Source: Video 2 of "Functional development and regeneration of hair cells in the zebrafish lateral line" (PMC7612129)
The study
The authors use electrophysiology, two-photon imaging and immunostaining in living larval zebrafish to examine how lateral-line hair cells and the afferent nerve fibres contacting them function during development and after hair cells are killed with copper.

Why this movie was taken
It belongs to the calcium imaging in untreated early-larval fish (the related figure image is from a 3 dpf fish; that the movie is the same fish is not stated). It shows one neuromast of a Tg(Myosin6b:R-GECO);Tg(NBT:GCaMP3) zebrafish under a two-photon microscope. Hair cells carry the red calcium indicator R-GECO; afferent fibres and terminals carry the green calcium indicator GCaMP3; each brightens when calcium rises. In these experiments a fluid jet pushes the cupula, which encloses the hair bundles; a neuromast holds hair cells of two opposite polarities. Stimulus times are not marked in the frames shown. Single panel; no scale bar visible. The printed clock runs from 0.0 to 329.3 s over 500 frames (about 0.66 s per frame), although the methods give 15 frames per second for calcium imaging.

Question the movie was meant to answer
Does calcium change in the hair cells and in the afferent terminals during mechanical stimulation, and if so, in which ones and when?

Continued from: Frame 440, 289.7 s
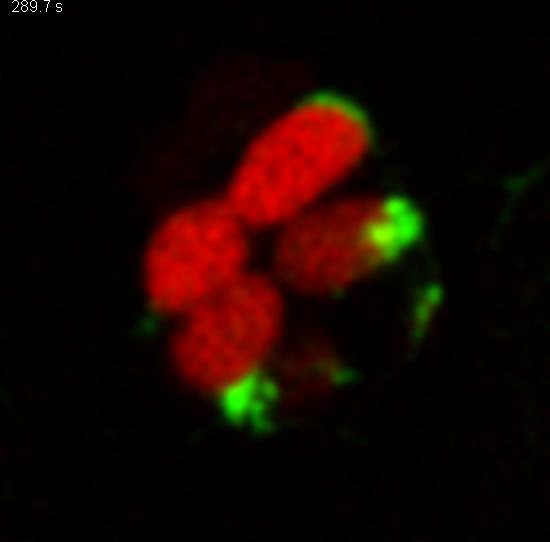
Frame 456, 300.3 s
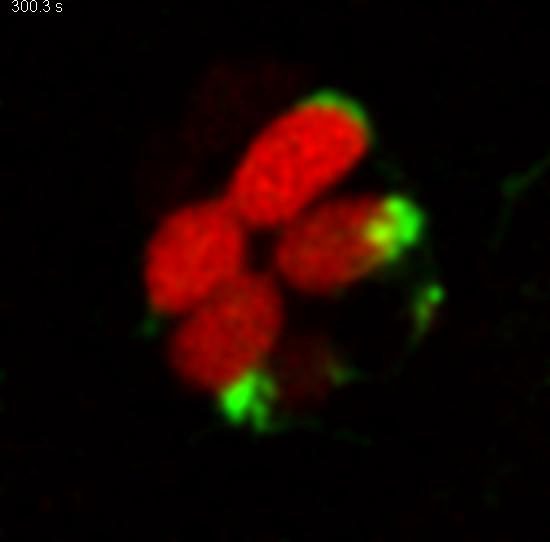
The second response of the cell opposite the fourth clear cell fills its cell body. R-GECO at the base keeps rising through 300.3 s, and the body climbs to about 20% above its level before the push. GCaMP3 in the terminal lobe peaks at about 292 s and then eases, so the ending again begins to adapt while calcium in its hair cell is still accumulating. The same divergence followed the onset at 122 s, which makes it a property of this synapse and not a chance tilt.

Calcium spreading from the base, together with continued entry through open transduction channels at the bundle, probably supplies the slower rise of the body. Whole-cell R-GECO cannot separate the two.

The rim-bearing cell gains several percent with it, without a clear change in its thin rim. The neighbour of the fourth clear cell slips a little lower from about 295 s, in addition to its ongoing recovery, as mild inhibition of the other polarity would allow. The fourth clear cell's ending and the neighbour's terminal stay at rest.

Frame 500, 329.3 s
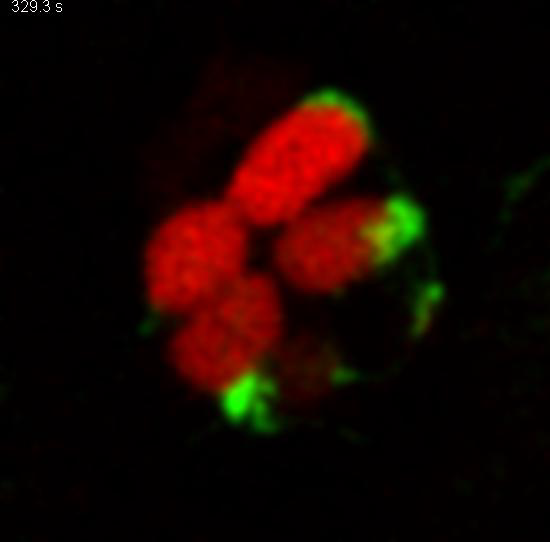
The last response runs its course. R-GECO in the body of the cell opposite the fourth clear cell climbs to a peak at about 317 s, more than 40% above its level before the push, then starts to fall. Its base reaches its maximum near 304 s, stays high until about 317 s and then drops steeply by 323-329 s, ahead of the body. The lobe against it brightens again at about 304 s and then fades to its resting GCaMP3 level by about 313 s, so the ending has adapted before the hair cell begins to recover. An end of the push at about 317-320 s fits the sudden turn at the base.

The rim-bearing cell holds a gain of about 8% with no clear change at its rim. The fourth clear cell and its neighbour drift slightly lower. By 329.3 s the neighbour shows a crease between two lobes, perhaps from an overlapping cell.

The movie therefore ends in the off phase of the fourth response. These timing arguments rely on the printed clock; at the methods' 15 frames per second, every change would be about ten times faster.

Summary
This neuromast responds four times, alternating between two groups of hair cells. A push opens transduction channels in one polarity, raising calcium and glutamate release, and closes channels open at rest in the other.

The fourth clear cell and its neighbour respond from about 43 and 204 s, with their endings. The cell opposite responds from about 122 and 283 s, with the terminal lobe at its base; the rim-bearing cell follows it weakly. Onsets are about 80 s apart, and each response builds for some 30-35 s before it declines.

Endings brighten early and adapt, R-GECO in the cell bodies climbs until the push apparently ends, and recovery is slow. Movement does not explain this: drift is small and gradual, the changes fill whole cells, and other structures stay level.

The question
Yes. Calcium changes in hair cells and in afferent terminals. R-GECO rises about 35-45% in the fourth clear cell and its neighbour in their two responses, while the cell opposite and the rim-bearing cell fall by about 10%. In the other two responses the cell opposite rises 40-50% and the rim-bearing cell about 10%. The fourth cell's small ending brightens four- to sixfold and the neighbour's terminal fills (its bright core saturates, so its gain is underestimated); the opposite cell's inner lobe gains 30-50%. The rim and the ending beside the dark gap show no clear response. Pushes are unmarked, so stimulation is inferred from the regular alternation; spontaneous events in developing hair cells are uncoordinated (PMC9112283). The printed clock may run ten times too slow, which would make each response about 3.5 s; the small ending's decay of 11-12 s would then be about 1.1-1.2 s, more plausible for GCaMP3.

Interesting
1. Cells dim while the opposite group is excited, as expected if inhibitory deflection closes channels open at rest. Other work finds that about half the hair cells signal both directions, lowering glutamate release for the negative one (PMC6325263). Confidence is high for the opposed change, moderate for the cause. Marked pushes with Emx2 or bundle staining for polarity would test it.

2. Endings fade while their hair cells still gain calcium. Depressed release and postsynaptic adaptation probably explain it, as in PMC7612133. At the opposite cell R-GECO starts at the base, together with the ending, before filling the body. Confidence is high for the pattern, moderate for the mechanism. Imaging glutamate beside GCaMP3 during held pushes would test it.

3. The rim-bearing cell changes calcium weakly and its rim does not respond. It may have a silent synapse, as many mechanosensitive lateral-line hair cells do (PMC5895622), or its active terminal may lie out of plane. Confidence is low. A z-stack with ribbon labelling and presynaptic calcium imaging would test it.

4. The GCaMP3 patch over the faint fifth cell brightens with the fourth cell's group, and fine processes join some endings. One afferent may serve several cells of one polarity, as afferents do in PMC2637426. Confidence is moderate for the response, low for a shared neuron. Sparse single-afferent labelling would test it.

